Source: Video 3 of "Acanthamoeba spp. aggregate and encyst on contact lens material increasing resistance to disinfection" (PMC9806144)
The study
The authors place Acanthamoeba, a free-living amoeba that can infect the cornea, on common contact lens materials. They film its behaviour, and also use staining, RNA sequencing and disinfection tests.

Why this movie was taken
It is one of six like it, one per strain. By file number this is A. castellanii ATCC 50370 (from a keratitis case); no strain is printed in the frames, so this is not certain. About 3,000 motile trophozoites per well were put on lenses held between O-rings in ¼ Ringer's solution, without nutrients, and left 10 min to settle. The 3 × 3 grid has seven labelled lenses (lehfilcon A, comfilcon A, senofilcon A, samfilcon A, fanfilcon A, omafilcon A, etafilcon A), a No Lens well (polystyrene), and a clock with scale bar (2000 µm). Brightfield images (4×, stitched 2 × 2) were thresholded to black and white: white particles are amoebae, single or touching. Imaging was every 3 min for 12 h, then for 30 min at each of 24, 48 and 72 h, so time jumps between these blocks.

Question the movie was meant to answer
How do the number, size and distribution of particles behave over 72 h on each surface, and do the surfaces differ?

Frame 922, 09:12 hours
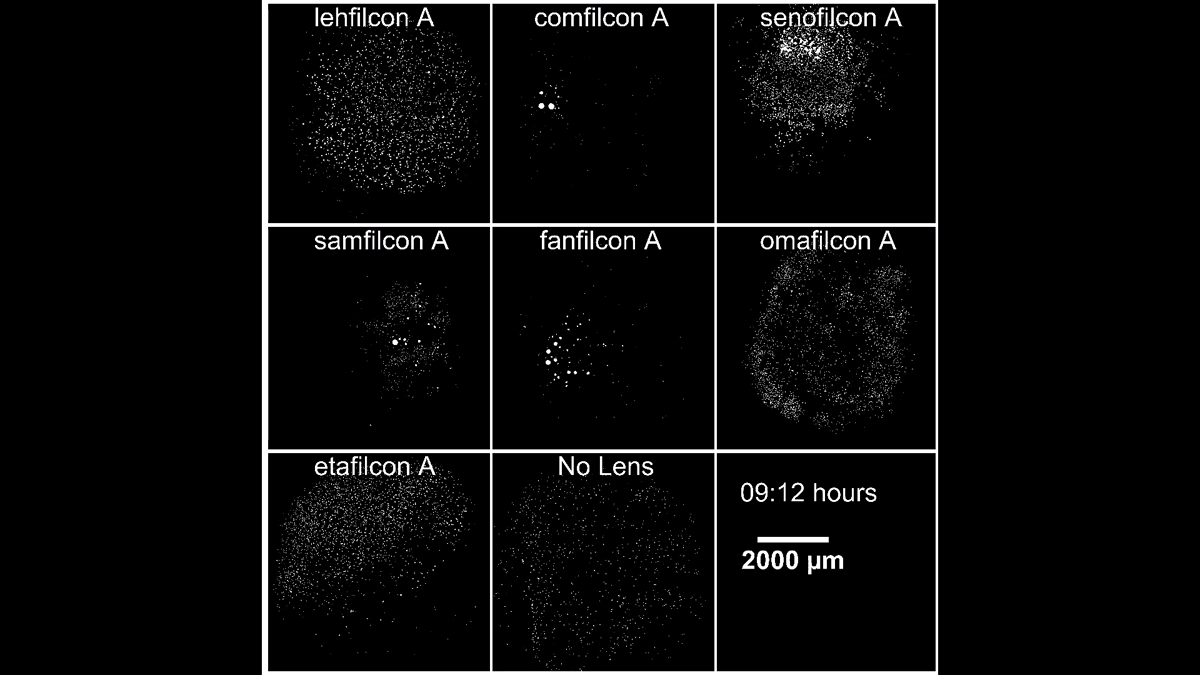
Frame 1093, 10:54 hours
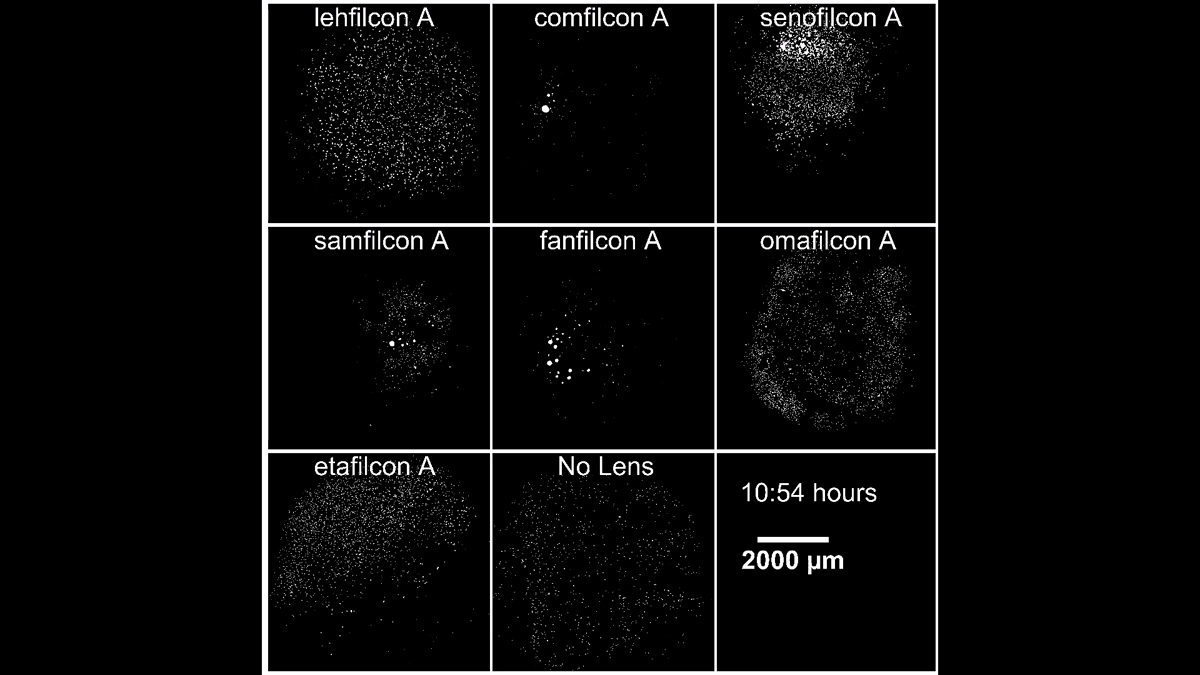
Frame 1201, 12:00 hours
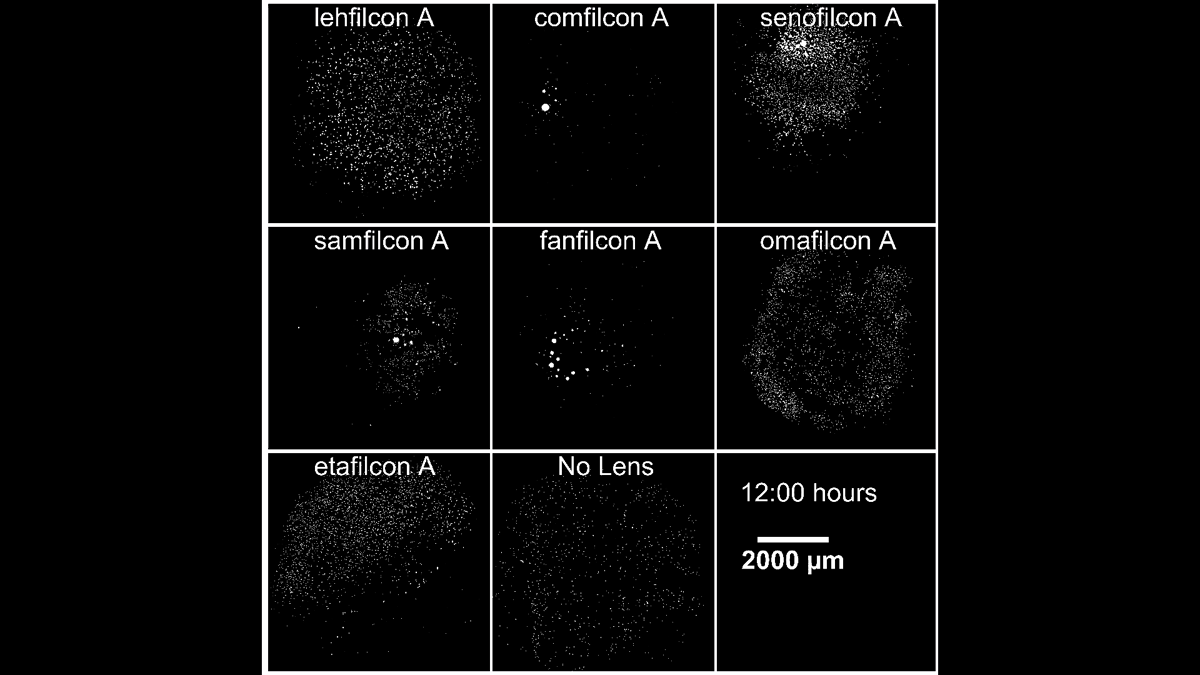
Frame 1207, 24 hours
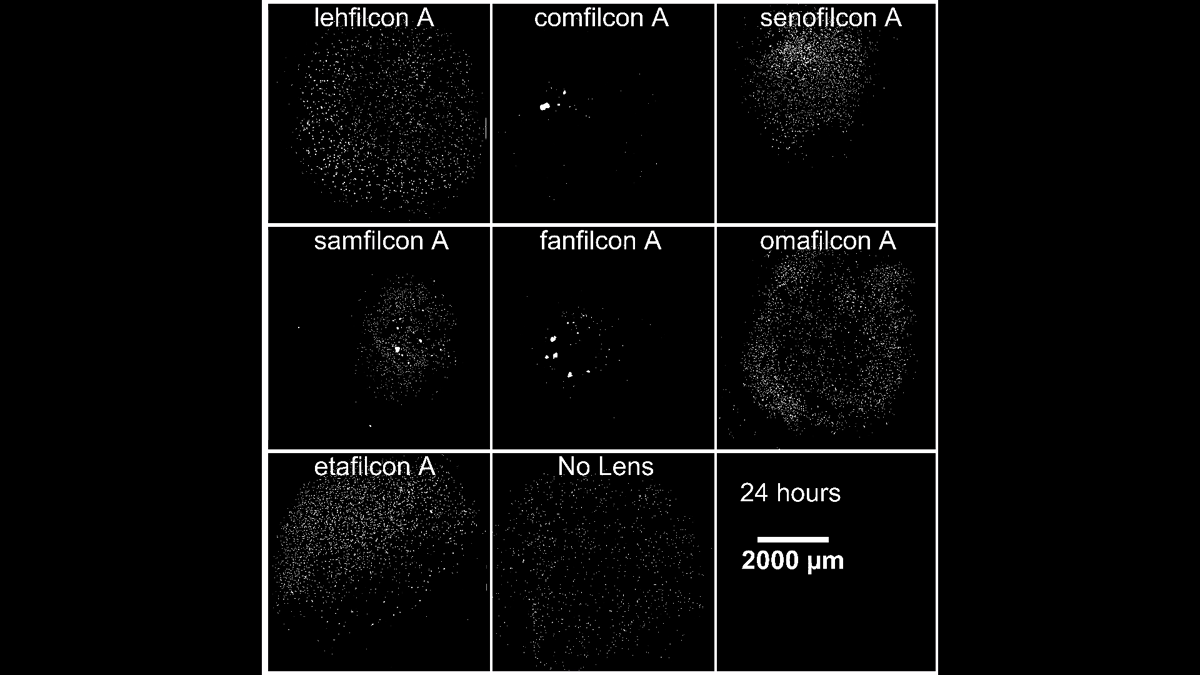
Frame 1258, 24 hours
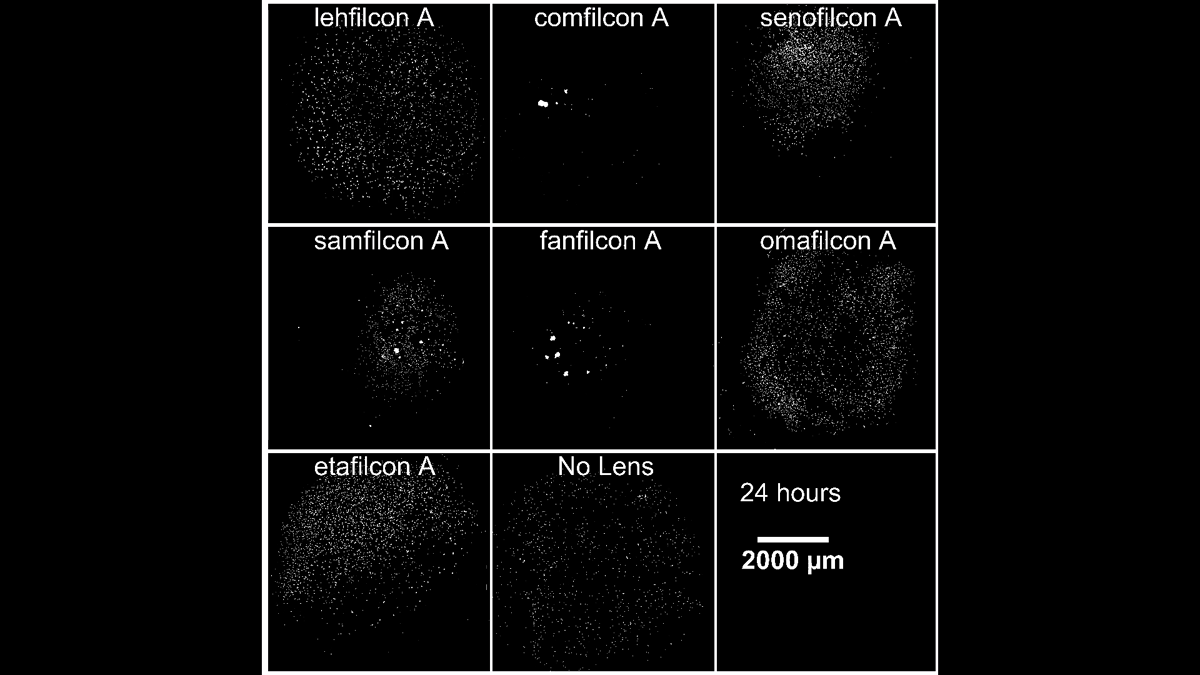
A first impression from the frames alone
Cell masses appear to change from liquid-like to shape-retaining between about 11 and 24 hours. Seen: two rounded masses meet near 09:42, form a dumbbell about 370 µm long (notes) and become nearly round by 10:54. At 24 h a two-lobed mass about 300 µm long keeps its length and lobes through the filmed block of about 30 min, whereas the earlier dumbbell had shortened substantially in that time. Lobed masses also persist at 48 and 72 h on comfilcon A and fanfilcon A. Inference: the aggregate may stiffen or jam as starved cells lose motility, adhere more tightly or start to build cyst walls. That would make shape relaxation a label-free readout of cell state inside the mass.

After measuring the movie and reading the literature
Older amoeba clumps mostly keep lobed shapes
In two A. castellanii movies, 16 of 21 elongated clumps sampled in the first 12 hours lost over half their elongation within 27 minutes, but only 1 of 12 sampled at 24 to 72 hours did; the cause was not tested.

What was not tested comes first: no stain was taken on the filmed masses, no late fusion was followed long enough from contact, and size could not be fully matched. The cause is therefore inference.

Starved Acanthamoeba gather into balls of many cells. The first reader saw two balls merge near 10 h, and a lobed mass at 24 h keep its shape. The pixels bear this out. At 09:43 two comfilcon masses form a 368 µm dumbbell; its aspect ratio falls from 2.12 to 1.08 with a time constant of 29 min, and its area shrinks by the 0.79 expected for two equal spheres becoming one. At 24 h a 303 µm two-lobed mass does not relax in 30 min, and the 48 h mass turns about 50° with its lobes intact. Three thresholds agree. But the 24 h mass was round at 12 h; its lobes arose off camera, with the plate moved between. This compares populations, not one object ageing.

In the two A. castellanii movies, 16 of 21 early windows lost over half their excess elongation in 27 min, against 1 of 12 late ones: 1 of 2 at 24 h, 0 of 4 at 48 h, 0 of 6 at 72 h. So the change is supported by 48 h; 24 h is undecided. Nearly all early windows come from Video 1. Late masses are larger, and every early window that failed to relax was large. Among large masses the contrast is 5 of 10 against 0 of 8, so size explains part of it.

The effect is not general. Video 6 leans the same way without significance; Videos 2 and 5 do not show it, and all strains pooled give p=0.11.

The likeliest cause is that cells stop rearranging as they wall up and lay down matrix. Staining shows cysts from 4 h and a matrix-like signal later, but in A. polyphaga, whose movie lacks the shape effect. In Video 7 motile outer cells leave one 24 h spheroid and a compact core of rounded cells stays. Against a simple link to cyst number, fusion does not slow up to 12 h. Weaker surface tension remains possible.

I found no shape or fusion measure in the passages of the paper I read or in Figs 4, 6 and 7; Figs 2, 3 and 5 were not opened. The nearest known case is ovarian cancer spheroids that stop coalescing as they mature. What is new is the Acanthamoeba time course. The deciding test is to join size-matched spheroids aged 6 to 48 h, film each contact for 2 h, then stain them with calcofluor.

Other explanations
1. Size and sampling: late masses are bigger and have unknown contact times. Early non-relaxing windows are all large, so this is partly true; the size-limited difference is 5/10 vs 0/8. About 20% as the main cause.
2. Lower surface tension or weaker adhesion rather than stiffening. Shape gives only the ratio of tension to viscosity; turning as one body argues for solidity but is not decisive. About 15%.
3. Plate transport between blocks (field shifts) rolls masses together or splits them. It probably made the 24 h lobes; it does not explain why they then failed to relax. Likely as a contributor.
4. Masses stuck to or gripped by the lens. Several drift and rotate; about 7%.
5. Overlap in projection. Lobes turn together with steady area; under 3% for the main case.
6. Threshold or frozen frames. Excluded at three thresholds and by 11 distinct images per block. Low resolution remains a limit.

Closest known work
PMC9806144 (opened, source): same spheroids; encystment and matrix with age; no shape relaxation found in the passages read.
PMC8358442 (opened, passages), the nearest: early 'moruloid' ovarian cancer spheroids coalesce, mature 'blastuloid' ones with a basement-membrane-like coat do not. Same: coalescence lost with maturation. Differs: human cells, 24 h endpoint; here old masses still join.
PMC7387529 (opened, passages): liquid-drop fusion model of human MSC and RPE spheroids; younger MSC spheroids fuse faster than 7-day ones. Same: age-dependent fusion. Differs: human cells, hours-scale.
PMC3870316 (not opened): Capsaspora aggregation.
Left as new: time courses of rounding in Acanthamoeba aggregates and its loss by 48 h in two A. castellanii movies. Seven searches returned no Acanthamoeba paper on this, among open papers by title and abstract only.

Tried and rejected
Gradual stiffening in the first 12 h: not seen; log-tau on age -0.10 ± 0.07 per h, on log area 0.76 ± 0.34, 52 events.
A rule for all strains: not supported (p=0.11; Videos 2 and 5 against).
My earlier statement that size could not account for the difference: withdrawn after recounting a check.
Late fusion with known contact: one filmed (Video 1 samfilcon 24 h, contact by frame 1246, AR 2.23 to 1.99 in about 7 min); too short, and if anything it was shortening. Before contact its smaller mass held AR 1.73-1.80 for about 22 min.
Rigid overlap as a population test: early median 0.77, late 0.83-0.84; too little separation.
First shape script failed on a bounding-box bug, fixed in a check.

